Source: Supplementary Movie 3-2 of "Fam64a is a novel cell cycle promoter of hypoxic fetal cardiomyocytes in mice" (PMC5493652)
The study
The authors isolate heart muscle cells (cardiomyocytes) from the ventricles of fetal mice, culture them under low (2-3%) or ambient (21%) oxygen, and study what controls their proliferation.

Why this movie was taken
It belongs to the direct time-lapse observation of single cells, with a label to confirm cell identity. The cells were transduced with a baculovirus carrying sarcomeric α-actinin-mCherry, a cardiomyocyte marker. This file is the phase contrast channel only, a single grey panel; the mCherry channel is a separate file, so no fluorescence is shown here. A red arrow is drawn in the first frame, presumably pointing out the cell to follow. The printed clock is minutes:seconds, from -120:00 to 660:00; zero is the first panel of the matching figure. With 40 frames this is about 20 min per frame. No scale bar is visible in the frames seen. The exact fetal stage and oxygen level for this recording are not stated.

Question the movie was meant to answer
What does the marked cell do over the recording, and how do its shape and contents change?

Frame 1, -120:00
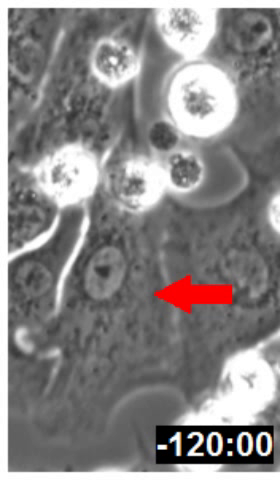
The arrow marks a ventricular cell from a fetal mouse heart. The companion α-actinin-mCherry channel of the same recording labels it as one elongated cell, which supports the cardiomyocyte identity that phase contrast alone cannot give. Fetal cardiomyocytes do two jobs that compete for the same cytoskeleton: they contract through sarcomeres, in which α-actinin anchors actin at the Z-discs, and they still divide. In neonatal rat ventricular cells, α-actinin is disassembled as early as prometaphase (PMC4467976), and around birth most cardiomyocytes leave the cell cycle, many after a last nuclear division without cytokinesis that leaves them binucleate. Oxygen rises sharply at that time, which is why the study compares low with ambient oxygen. Following one cell can separate true division from binucleation, arrest or death.

At this point the cell is in interphase. Its nucleus is a single smooth oval with an intact boundary and one dense, angular nucleolus, so ribosome production is probably active and the chromosomes have not condensed. Its thin, granular cytoplasm is spread flat, pressed against neighbours along two seams that match the edges of the labelled cell. Phase contrast cannot tell G1, S and G2 apart. The bright round cells nearby are thick and poorly spread, some perhaps loosely attached on top, and the small dark granular spheres are probably dying cells or their remains.

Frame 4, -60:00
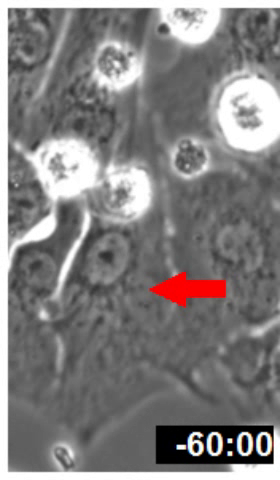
The marked cell remains in interphase. Over this hour its nucleus keeps a continuous oval envelope, and the cell stays spread flat with no rounding. The nucleolus stays dark, angular and practically unchanged in size through -60:00, so nothing points to chromosome condensation or nucleolar disassembly; the slightly softer nuclear rim in that last frame is more likely focus.

The surrounding layer is more active. The smooth, apparently cell-free pocket beside the large round cell shrinks stepwise until its border is largely lost, probably because neighbours push thin actin-driven lamellae over it. The free margin below, close to the marked cell's labelled lower end, instead becomes drawn into concave arcs meeting at a point, which suggests tension between adhesions.

The large round cell drifts sideways without respreading or dividing, and one of the small dark spheres beside it disappears, which fits weak attachment. Its dark clumps alone do not establish mitosis.

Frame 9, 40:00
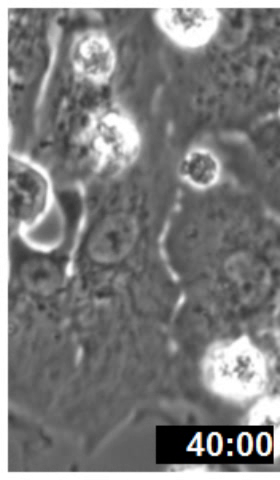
The marked cell stays in interphase. Its oval envelope remains closed through 40:00 and the cell does not round up. The nucleolus remodels from a compact, angular body into a dark, branched one without shrinking, and the nuclear outline is slightly larger than two hours earlier. Growth of the nucleus would fit S or G2, but this small change alone cannot place the cell in the cycle.

The bright seam between the marked cell and the neighbour on its far side sharpens into a curved, beaded line, probably a raised or overlapping border pulled by both cells.

Round cells are displaced much faster than spread ones, and at 20-minute sampling their identities become uncertain after 0:00, which again fits weak attachment. The small dark sphere stays in place while thin, ruffle-like folds shift beside it. If those folds are its own, it is a living, adherent cell, perhaps a phagocyte, rather than a dying one as I first suggested; they could also belong to a cell underneath.

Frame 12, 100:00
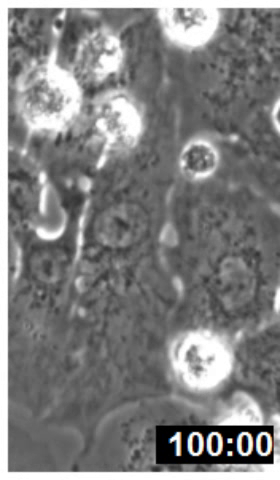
The marked cell is still in interphase, with no rounding and no visible chromosomes. By 100:00 its nucleus looks rounder and more mottled with a softer rim, but it still contains one dark, now elongated nucleolus of about its former size. A cell in prophase would be expected to lose that body, so remodelling or focus explains the mottling better.

Its contacts change more clearly. The beaded seam with the far neighbour swells into lens-shaped pockets by 80:00, then thins to a faint line with one main pocket left at 100:00. The two cells are probably parting locally between persisting adhesions, then closing most gaps again; blebbing could look similar. The opposite seam stays taut and beaded.

In the companion channel the lower end of the marked cell forms a concave edge between two points, as expected for an edge under tension between adhesions. The granular bulge that now faces it carries no label, so another cell's thin lamella is probably advancing there over the bare space. The nearby round cell shifts toward the marked cell without dividing.

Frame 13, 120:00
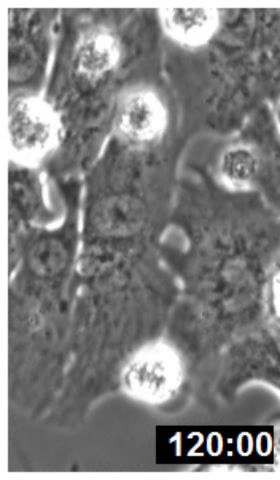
The marked cell remains in interphase: its nucleus is an oval with a closed boundary and still one dark, elongated nucleolus, as at 100:00. Faint parallel striations run through its cytoplasm from near the nucleus toward the lower margin. The companion α-actinin channel also shows lengthwise streaks, so these are probably myofibrils or actin bundles under tension, although sarcomeres cannot be resolved.

Below this cell, the granular material has gone and smooth, apparently bare substrate borders concave arcs. A motile neighbour probably extended there and withdrew, so the lamella I proposed did not go on to cover the space. The nearby round cell now sits over that margin, drawn to a point along the seam, which suggests a remaining adhesion.

One pocket in the far seam widens, so the contacts are still loosening locally. The small dark sphere moves away from the marked cell beside a smooth, fan-shaped area, which may be its own lamella and would support a living, motile cell.

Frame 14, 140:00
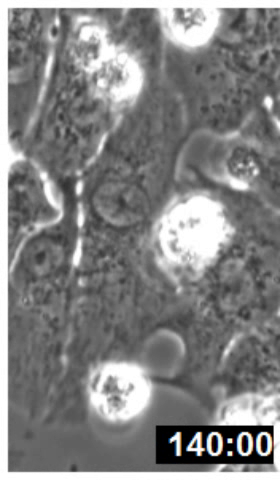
The marked cell remains in interphase: its nuclear envelope is closed, the cell has not rounded up, and the companion channel shows it still spread along its full length. Its nucleus has become rounder, with a somewhat smaller, less angular nucleolus. This could be G2 preparation, but nucleolar shape has been changing throughout, so only persistence would make it convincing. The near seam stays taut and beaded.

A large round cell now covers the pockets in the far seam. It probably slid in over the layer, perhaps from just outside the field, because the far neighbour's nucleus is still visible beside it. Mitotic rounding therefore need not be invoked, although its track is uncertain at this sampling. The round cell below moves along the margin, and a smooth, rimmed pocket appears beside its former position, probably a gap where the thin sheet has locally opened.

The small dark sphere loses part of its halo and joins its smooth fan, which strengthens the reading of a living cell spreading a lamella.

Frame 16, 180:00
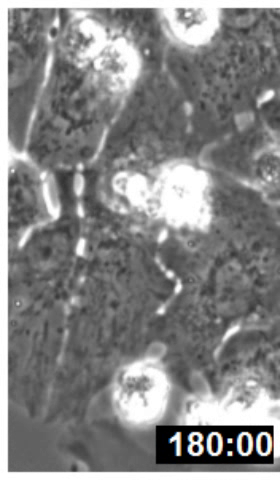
The marked cell stays flat and in interphase as far as can be seen. It keeps a closed, oval nucleus at 160:00, but by 180:00 the large round cell has moved off the far seam toward it, and a cluster of smaller bright, vesicle-like bodies lies over the nucleus. The companion α-actinin channel shows the labelled cell still stretched out beneath them, with no loss of area since 140:00. Mitotic rounding of the marked cell is therefore very unlikely, and the bodies are probably lobes or blebs of the round cell, or a second loosely attached cell. The near seam also stays taut.

The uncovered far seam is a zigzag of bright beads, so the two cells still meet there through discontinuous contacts. The labelled cell reaches it with a small point, probably an adhesion under tension. The small rimmed pocket below shrinks stepwise, fitting a gap being resealed by spreading sheet edges. The smooth fan shrinks as its dark sphere moves away, probably a motile cell withdrawing its trailing lamella.

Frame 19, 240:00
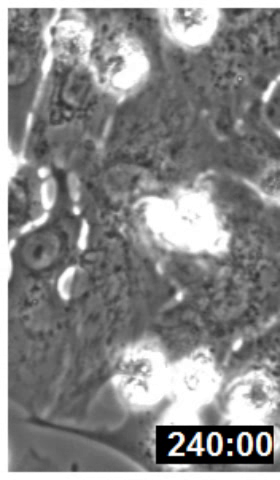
The marked cell is still in interphase. As the bright bodies over it merge into the large round cell, which shifts toward the far neighbour, a faint oval re-emerges at about the old nuclear position by 240:00. The companion α-actinin channel shows a nucleus-sized unlabelled gap at this level by 220:00, within a cell that stays flat and fully spread, so the nucleus has persisted. Its surrounding cytoplasm remains striated.

The near seam changes most clearly. A pocket appears by 200:00 and swells into a dome by 240:00, while the seam below it fades. The two cells may be separating around trapped fluid between persisting adhesions; a bleb remains possible. The neighbour there shows a closed nucleus with a compact nucleolus. The far seam loses most of its beads, so its gaps are probably closing.

The scalloped lower margin at 200:00 straightens by 220:00 beside a smooth curved edge, probably another cell's lamella advancing. Round cells gather along that margin, but some emerge from behind the clock, so division cannot be inferred.

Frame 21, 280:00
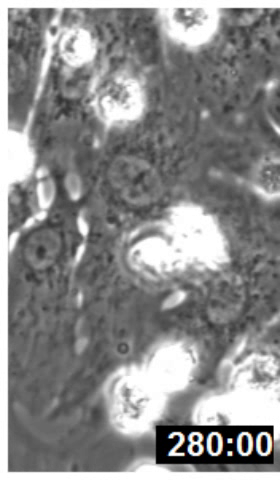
The marked cell is in interphase, and its nucleus is exposed again. As the round cell shifts off it, a large oval nucleus shows a continuous rim by 280:00 with irregular dark bodies inside, probably nucleoli. It is some 20% larger in outline than at the start, which would fit S or G2 growth or simply more flattening. It has also advanced more than one nuclear length relative to the near neighbour's nucleus since -120:00, and the labelled leading end has moved the same way, so this cardiomyocyte is migrating slowly away from the lower margin. The round cell's lobe now carries curved folds like ruffling membrane.

The far neighbour also shows an intact nucleus, while one pocket on their shared seam enlarges. In the near seam, the dome narrows by 260:00 and is gone by 280:00, as small pockets form a chain farther down. Trapped fluid may be redistributing between persisting adhesions, which makes a bleb less likely.

The smooth edges and dark cleft at the lower margin fade to a faint arc, probably because spreading lamellae now meet or overlap. Two round cells beyond the marked nucleus touch, then separate; both existed beforehand, so this is not division.

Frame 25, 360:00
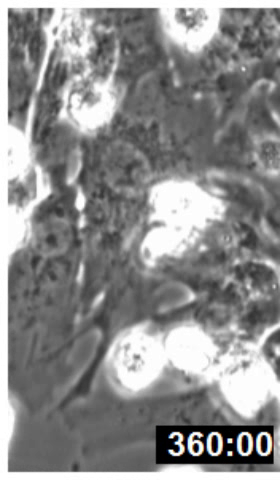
The marked cell stays in interphase, now about eight hours into the recording, but it is pulling in its rear. In the companion channel its labelled lower end withdraws by roughly three quarters of a nuclear length after 300:00, becoming thin and ragged, while the leading end holds its position; this fits tail retraction in a slowly migrating cell. Its nucleus keeps a closed oval outline through 340:00 with several irregular dark bodies in place of a single nucleolus. By 360:00 the rim and nucleoli look fainter, which could be focus or early remodelling.

A dark, tapering wedge beside a lens-shaped pocket replaces the straight lower end of the near seam by 360:00. It lies beyond the labelled tail, so it is probably a neighbour's process in the space the marked cell has left. The far-seam pocket widens into a dome.

Coarse granular material progressively obscures the far neighbour's nucleus. A motile cell overriding it is likelier than mitosis, though the neighbour's own retraction remains possible. At the lower margin, granular cytoplasm appears by 320:00 and gives way to smooth area by 360:00, another transient advance. The strand between round cells at 300:00 joins pre-existing cells, so it is not evidence of cytokinesis.

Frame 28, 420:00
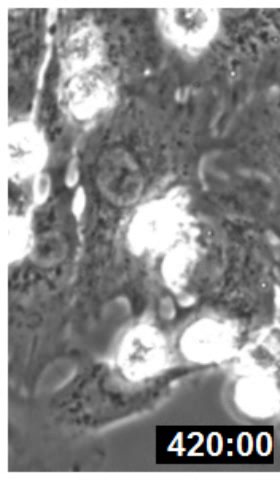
The marked cell is still in interphase. The faint nucleus of 360:00 regains a firm oval rim by 400:00 and holds it at 420:00 with dark, irregular nucleoli, and the companion channel keeps a nucleus-sized unlabelled gap throughout, so that softening was not nuclear envelope breakdown. The nucleus is now about 30% larger in outline than at the start, as expected of a cell that has grown through S and G2, although flattening would do the same. The labelled cell has become shorter and broader, with pointed ends at its lower side.

The surroundings keep remodelling. The dark wedge beyond its tail is gone by 380:00. Pockets persist higher up the near seam, and a smooth, domed pocket opens beside the round cell below, then narrows. The far-seam pocket shrinks and gives way to two small ones by 420:00, probably as its adhesions reseal and shift.

The coarse clumps over the far neighbour disperse into finer granules by 380:00, fitting an overriding cell that moves off or flattens and arguing further against mitosis. At the lower margin, an unlabelled sheet spreads by 400:00, then contracts to a dense, granular band with a bright oblique edge against bare substrate, probably another cell's actomyosin-driven retraction.

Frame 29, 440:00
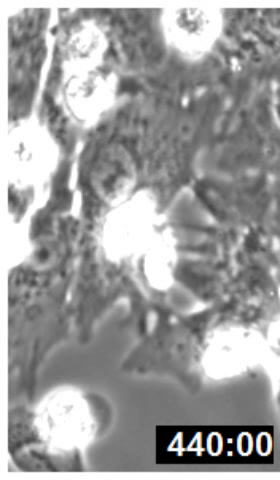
The marked cell begins to draw in its far edge while its nucleus is still closed. Between dark strands beyond the overlying round cell, straight-sided smooth windows open toward the far neighbour. In the companion α-actinin channel the main edge has pulled back and two thin labelled arms cross this space, so at least some of the strands are the marked cell's own retraction fibres, still anchored while its cortex contracts. Its nucleus keeps an oval rim with dark, irregular bodies as the round cell slides up against it, and the unlabelled nuclear gap persists, so the envelope is probably intact: late interphase or at most early prophase.

The lower margin pulls apart in the same interval. The dense band there gives way, granular cytoplasm now lies farther out, and bare substrate reaches up into the layer in concave arcs between pointed corners. An unlabelled contractile cell has probably lost its adhesions here and withdrawn, leaving the remaining edges tensed between anchors. A round cell sits beside the displaced cytoplasm and was probably carried with it, though 20-minute sampling leaves its identity uncertain. The near-seam pockets narrow into slits, consistent with stretching along that border.

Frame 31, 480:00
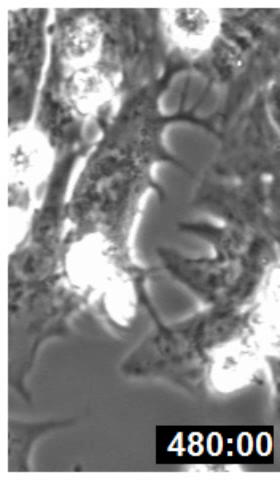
The marked cell is entering mitosis. At 460:00 its nucleus is still bounded, and the companion channel still shows the unlabelled nuclear gap, but the dark nucleoli are gone and coarse granules fill it, as expected of condensing chromatin in prophase. By 480:00 no oval nucleus can be traced, only irregular dark clumps, and the nuclear gap has filled in: the envelope has probably broken down, although the cell is also thicker and out of focus there. Its α-actinin label now looks bright and diffuse instead of fibrous, which fits the release of Z-disc α-actinin that accompanies envelope breakdown in neonatal rat cardiomyocytes (PMC4467976), with the same caution about thickness.

The cell contracts at the same time. Its labelled area falls by about 40% between 440:00 and 480:00, and the small gaps that opened along the far border at 460:00 merge into a long strip of bare substrate crossed by dark strands, probably retraction fibres or bridges still holding at adhesions. Its free edge becomes smooth, concave and strongly haloed, so it has thickened under cortical tension, but it stays elongated and does not become a sphere. No metaphase plate is visible.

The overlying round cell shifts toward the near seam, probably carried by the retreating cytoplasm.

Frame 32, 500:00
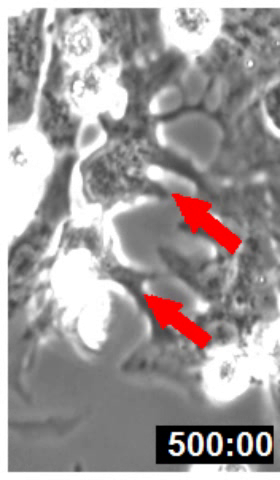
The marked cardiomyocyte has divided between frames. Its single body at 480:00 is now two: a compact, granular upper one and a lower one largely hidden by the overlying round cell. A deep cleft of bare substrate with bright, steep edges cuts in from the far side to a narrow, bright zone near the near seam. The companion channel shows two compact α-actinin-labelled bodies of similar size, end to end along the former long axis and joined at most by a thin, faint link, so the furrow has passed almost completely between them. The two new arrows fit the authors marking two daughters. An actomyosin ring probably drove the furrow, because a torn sheet would not be expected to give two smooth, compact halves.

The label remains bright and diffuse in both bodies, which fits sarcomeres still taken apart, although they are also thick. The cell never became a sphere: both halves still reach toward the far neighbour by labelled arms, so residual adhesions may have anchored it through mitosis. Anaphase fell between samples and chromosomes cannot be seen, so equal nuclear segregation has to be judged from the nuclei that re-form. A thin midbody bridge may persist near the seam.

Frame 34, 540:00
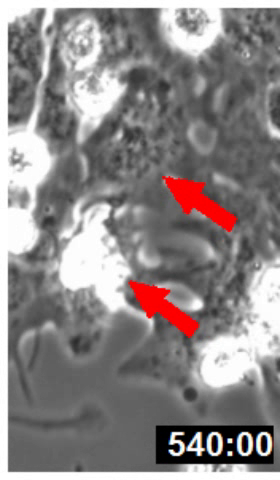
Both daughters are flattening and respreading, as expected after cytokinesis, when cortical tension falls and adhesions and actin-driven lamellae re-form. By 520:00 the compact upper body has broadened and lost much of its steep, bright edge, and by 540:00 it merges into the layer while the gaps toward the far neighbour shrink to small pockets. Its granular centre coincides with a large unlabelled gap at 540:00, probably the re-forming nucleus. The lower daughter is hidden in phase contrast under the lobed round cell, but the companion channel shows it spreading too: its labelled area grows by about half, it sends a new lamella down past the old margin, and it keeps labelled arms toward the far neighbour.

The α-actinin label changes from diffuse to streaked in both, which fits myofibrils reassembling; in neonatal rat cells this starts in late telophase (PMC4467976), though flatter cells are also sharper in focus.

The cleft loses its sharp walls, and part of it is covered by thin material. Labelled, curved streaks lie where the two daughters meet, so their own lamellae close at least the inner part. A narrow waist persists between the two labelled areas, which argues against early furrow regression.

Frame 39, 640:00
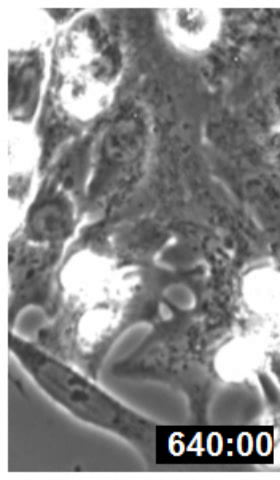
Both daughters of the marked cardiomyocyte respread as separate, flat cells. The upper one keeps widening: the smooth sheet beside its granular body is labelled, so it is this daughter's own lamella, and the condensed, bright-edged lens at 600:00 is only its thicker nuclear region, not a retraction of the cell. An oval, rimmed nucleus shows within that region by 640:00, over a lasting gap in the label, as expected when a nucleus re-forms after mitosis.

The lower daughter stays under the lobed round cell, yet the granular projection emerging below it is labelled: a lamella that pushes out across the bare margin by 600:00. Its label also keeps one main gap at a steady place from 560:00 onward, smaller than the upper one and probably its nucleus. With one gap per daughter and a waist between two differently oriented sets of α-actinin fibres, completed division is much likelier than one binucleate cell, although a fine bridge cannot be excluded. The cleft has shrunk to small pockets, still crossed by a labelled arm of the lower daughter.

A separate, unlabelled cell migrates in across the bare substrate. Its thin process lengthens, broadens into a ruffled lamella by 600:00, and its spindle-shaped body follows, with an intact nucleus. It is probably fibroblast-like, and it meets the scalloped margin, enclosing bare pockets.

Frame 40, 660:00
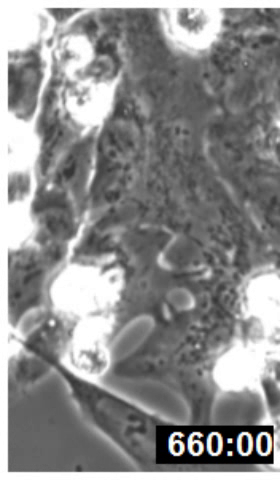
The two daughters stay flat and next to each other at the end of the recording. The oval nucleus of the upper one remains in place over its gap in the α-actinin label, though its rim is fainter. Its border with the near neighbour straightens into a taut, bright line, probably tension transmitted through re-formed contacts. The remaining cleft pockets shrink slightly as spreading cytoplasm keeps closing them.

The lower daughter is still covered in phase contrast, as the overlying round cell pushes its lower lobe out to the migrating cell's edge. The companion channel keeps a single main gap in its label, probably its nucleus, and bright fibre bundles along its outer side. Each daughter has spread to more than twice its labelled area at 500:00, so by this measure both have recovered from division. Two daughters with one nucleus each is therefore the best reading, with the lower nucleus inferred rather than seen.

The migrating cell moves fastest. Its nucleus advances by about a body width or more along the margin, while its rear thins to a dark strand, fitting actomyosin-driven retraction of the tail. Granular cytoplasm, perhaps from another cell, appears behind it, and a bare pocket there narrows. The larger enclosed pocket splits in two as cytoplasm bridges it.

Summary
Fetal ventricular cells form a thin, adhesive layer in which actomyosin tension, cell contacts and spreading lamellae are balanced, while loosely attached round cells slide over it. The marked cell, labelled with α-actinin in the companion channel and so probably a cardiomyocyte, stayed flat and in interphase from -120:00 to about 440:00. Its nucleus remained closed wherever exposed, grew about 30% in outline by 400:00, and its single nucleolus became several irregular bodies. The cell migrated slowly away from the margin and withdrew its tail after 300:00, while its borders repeatedly opened into pockets and resealed.

At 440:00 the cell drew in its far edge, leaving thin labelled arms. At 460:00 the nucleoli were gone from a still bounded nucleus, probably prophase; by 480:00 the nucleus could not be traced and the labelled area had fallen by about 40%. By 500:00 there were two labelled bodies, end to end. Both respread, the upper beside the layer and the lower under a round cell and out across the margin, each more than doubling its labelled area by 660:00. An unlabelled, probably fibroblast-like cell migrated along the margin.

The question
Largely answered. The marked cell divides in two after more than nine hours in interphase. It is flat with a bounded nucleus until about 440:00, loses its nucleoli at 460:00, contracts with dark clumps and no traceable nucleus at 480:00, and is two bodies with two arrows at 500:00. An oval nucleus shows in the upper daughter by 640:00; the lower nucleus is only inferred from a lasting gap in the label. The α-actinin label turns from fibrous to bright and diffuse at 480:00 to 500:00 and is streaked again by 520:00 to 540:00. This fits sarcomere disassembly and reassembly (PMC4467976), although thickness and focus change too. Neither a metaphase plate nor separating chromosomes were seen at 20-minute sampling, and a fine bridge between daughters cannot be excluded. The panel alone does not establish cardiomyocyte identity; the companion channel does most of that work.

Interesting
First, the cell divided without becoming a sphere, keeping labelled arms toward its neighbour (480:00 to 500:00). Persistent adhesions may let heart cells divide while mechanically connected. I am confident of the arms, less of their role. Imaging tagged N-cadherin, paxillin and histone every 2 minutes, with adhesion perturbation, would test this.

Second, the cell began retracting its far edge at 440:00, before its nucleus was lost at 480:00. Mitotic cortical contraction may start before envelope breakdown, or the retraction of the lower layer in the same interval may have released tension and favoured mitotic entry. With one event, coincidence is quite possible. Laser-cutting or stretching the layer while recording a cell-cycle reporter such as FUCCI would separate these.

Third, border pockets opened and closed over tens of minutes (120:00, 280:00), possibly because contraction strains the contacts. I am confident of the remodelling, unsure of the cause. Fast imaging of junctions and beating, with and without blebbistatin, would test it; a fluid-phase dye would distinguish gaps from blebs.

